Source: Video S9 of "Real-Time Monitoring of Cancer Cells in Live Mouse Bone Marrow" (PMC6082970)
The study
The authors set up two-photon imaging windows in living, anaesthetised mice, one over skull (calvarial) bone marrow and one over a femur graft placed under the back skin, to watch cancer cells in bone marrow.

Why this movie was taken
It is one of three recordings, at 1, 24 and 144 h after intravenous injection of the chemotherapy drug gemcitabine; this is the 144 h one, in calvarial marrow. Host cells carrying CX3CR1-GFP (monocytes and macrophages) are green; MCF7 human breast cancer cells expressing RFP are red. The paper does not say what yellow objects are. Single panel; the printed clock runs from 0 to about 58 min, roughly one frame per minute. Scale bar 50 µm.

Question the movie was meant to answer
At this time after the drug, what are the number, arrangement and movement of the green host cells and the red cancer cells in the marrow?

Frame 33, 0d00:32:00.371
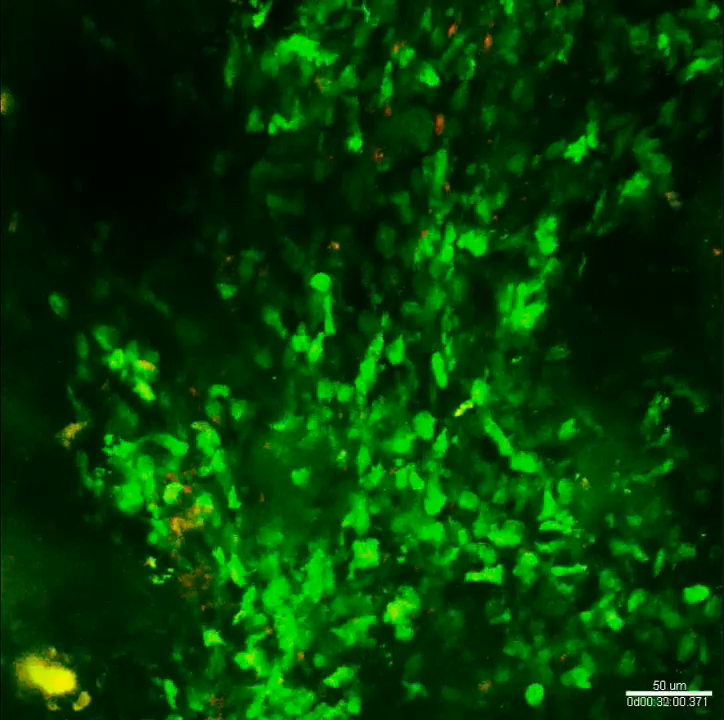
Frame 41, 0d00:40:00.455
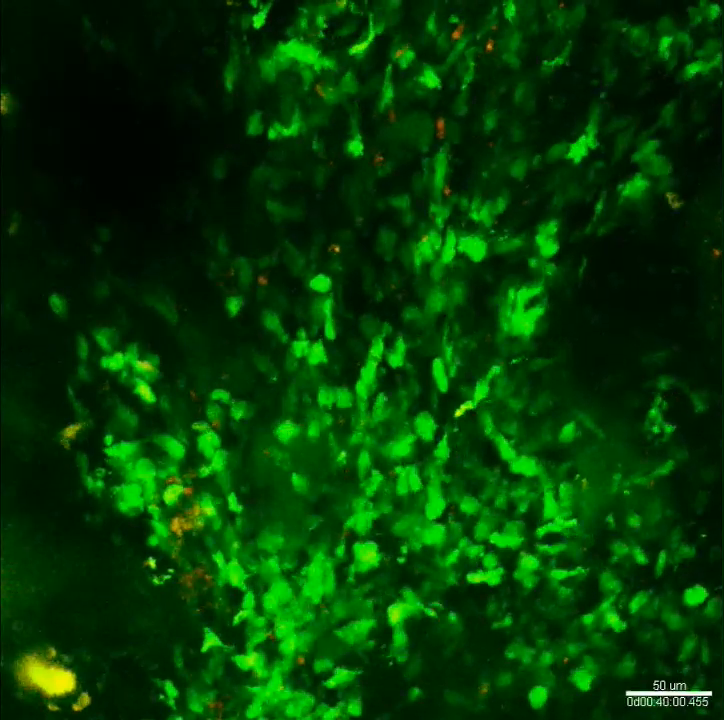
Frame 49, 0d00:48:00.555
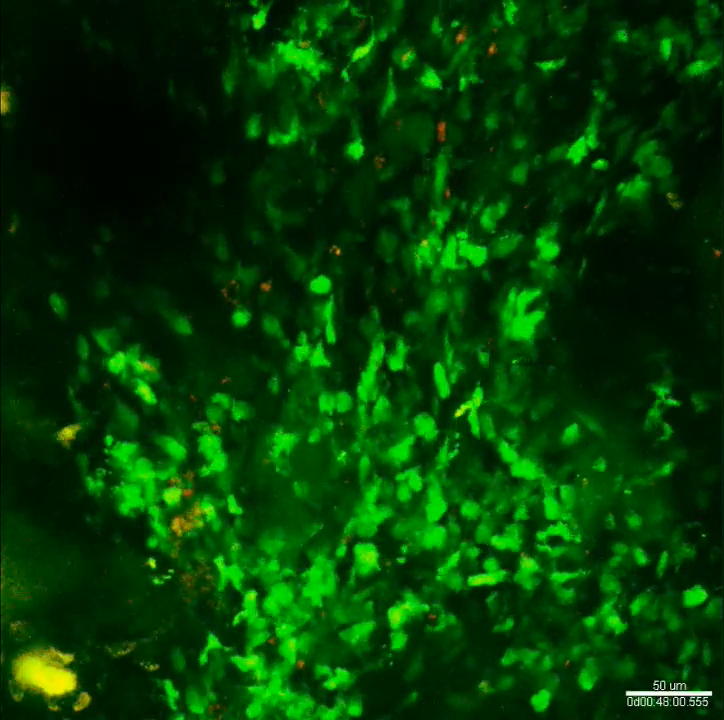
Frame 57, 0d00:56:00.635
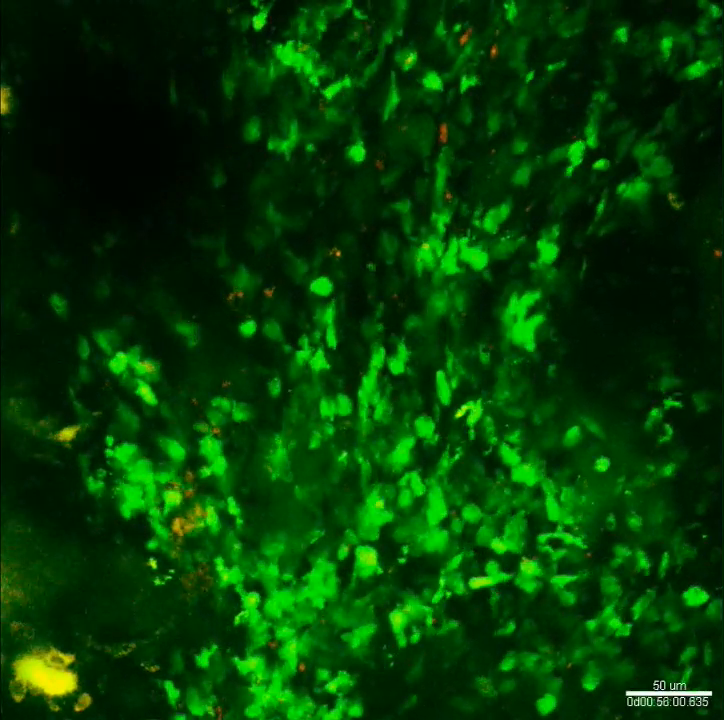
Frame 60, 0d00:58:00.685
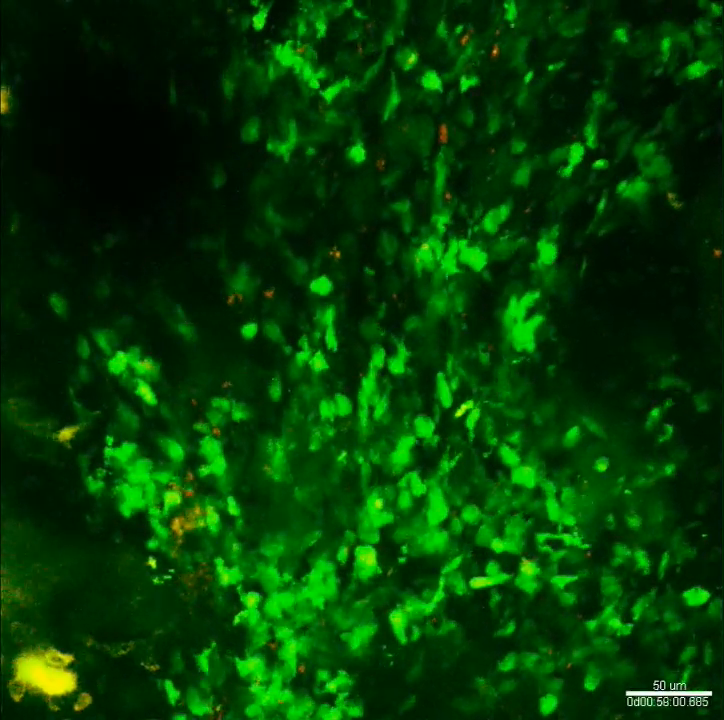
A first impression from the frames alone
One aggregate visits the same RFP speck twice and leaves it behind each time. Seen: a lateral process covers the speck at about 38-41 min and withdraws with the speck still in place; a thicker hooked process comes alongside from about 49 min and is gone by about 57 min. Repeat visits without removal would suit sampling of material that is not readily engulfed. Known: phagocytes probe targets before uptake. Alternative: the processes run along the gap edge regardless of the speck and overlap it in projection.

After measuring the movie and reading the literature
Immune cells touch tumour speck, leave it behind
In living mouse bone marrow, an arm from one green immune-cell cluster lies over a tiny red tumour-marked speck for about four minutes, withdraws, and about seven minutes later comes back beside it; the speck stays, while a second green cell curls around it, but across all red specks such visits are no commoner than at matched random spots.

The claim kept is small: in one event, at one speck, processes from one CX3CR1-GFP aggregate approached twice and withdrew twice, and the RFP speck was still there. Targeted sampling was tested against random spots and not supported; contact in depth cannot be tested, since no z-stack is given.

For the first half hour the aggregate stays 7-8 um away. A side process then grows out, lies on the speck in frames 39-41 and has cleared it by frame 44. From frame 50 a thicker hook comes within a micrometre and is gone at frame 58. The second visit abuts the speck and does not cover it. Red after the visits is within its early range, although it falls from a peak at frame 48, so partial loss or focus change is possible.

The first reader missed a second participant. A fainter green cell on the right brightens from about frame 33 and sends an arc round the speck. A closed green rim round a dark space holding the speck is present by the end. The speck is left by the aggregate but not left alone, so 'not readily engulfed' cannot be concluded. Nor is uptake shown: rims like this occur 28-58 times per frame, mostly without RFP.

Following specks through drift, covering visits were 0.23 per speck against 0.27 at matched spots (39 specks). A proximity version that detects both visits gave no excess at three thresholds (35-46 specks), and in S7 fewer visits than controls (54-55 specks). In favour of something specific, only 4-8% of this speck's own matched spots had two visits; but it was chosen after viewing, and 1-3 of 35-46 specks reaching two is about what chance gives. The aggregate also works an arm away from the speck.

Elsewhere only S6 shows a touch-and-leave, by eye. The paper reports contact without clearance in general; Figure 2C shows this field but marks another cluster. Figures 1 and S1 do not show it. Aborted phagocytic cups are known, about 40% of attempts in zebrafish microglia.

I put undirected protrusion or overlap at about 65%, real probing at 20%, uptake by the second cell at 10%, artefact at 5%. Speck identity, number of cells in the aggregate and cause of withdrawal are untested; a z-stack and several more hours would decide.

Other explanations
1. Repeated probing or aborted uptake of a tumour fragment (about 20%). For: tip lands on the speck, retracts, returns; two visits are uncommon at this speck's matched spots (4-8%). Against: no enrichment over all specks, no depth, and single cells are not resolved in the aggregate, so 'one aggregate' may be two phagocytes.
2. Second green cell engulfing the speck, or an unlabelled cell carrying it (about 10%). For: coverage rises steadily and a closed rim persists. Against: rims are common here, the speck often lies near the rim, facing-side coverage by the first measure falls again to 0.53 at f60, and no inward transport is seen.
3. Pure depth overlap: a form of the best explanation; not excluded.
4. Artefact (about 5%): colour smearing by compression, saturated green lending or masking red, and a tracker jump of about 2 px while covered. Against: smooth shape change over 5-8 frames per visit, no field jump or repeated frame.

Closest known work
Nearest: PMC9674339 (opened, passages): zebrafish microglia start about 10 phagocytic cups per hour round apoptotic neurons, about 40% aborted, including cups that release the target. Same: process reaches, surrounds, releases within minutes. Differs: species, tissue, proven target, many events.
PMC5048169 (opened, passages): two-photon record of Kupffer cells contacting or engulfing B cells; antibody-driven, liver.
PMC7948798 (opened for a word search on failed attempts, no match; abstract): cups and sinking uptake in macrophages.
PMC8884913 (abstract only): marrow macrophages take up dying leukaemia cells. PMC7612538 (abstract only): uneven corpse uptake in flies.
Source PMC6082970: contact without clearance.
Left as new: one possible example in mouse marrow after chemotherapy, unproven.

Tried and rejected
Fixed-position visit test: discarded, it omits the drifting target and returned 0 visits here (it also gave fewer visits at specks than controls in all three movies). Drift-following covering test: catches visit 1 only. Proximity test: catches both visits, still no enrichment; the one positive difference, +0.05 at threshold 150, has a CI of -0.13 to 0.28. Ring fit: scores near zero before about f49, when the arc is incomplete. Ring counts: shape alone is not evidence of engulfment. The S7 double-visit case inspected was a very faint speck with mobile cells nearby, not convincing. Controls are matched on green level only, and specks inside bright green were excluded, so the lower S7 rate should not be read as avoidance.

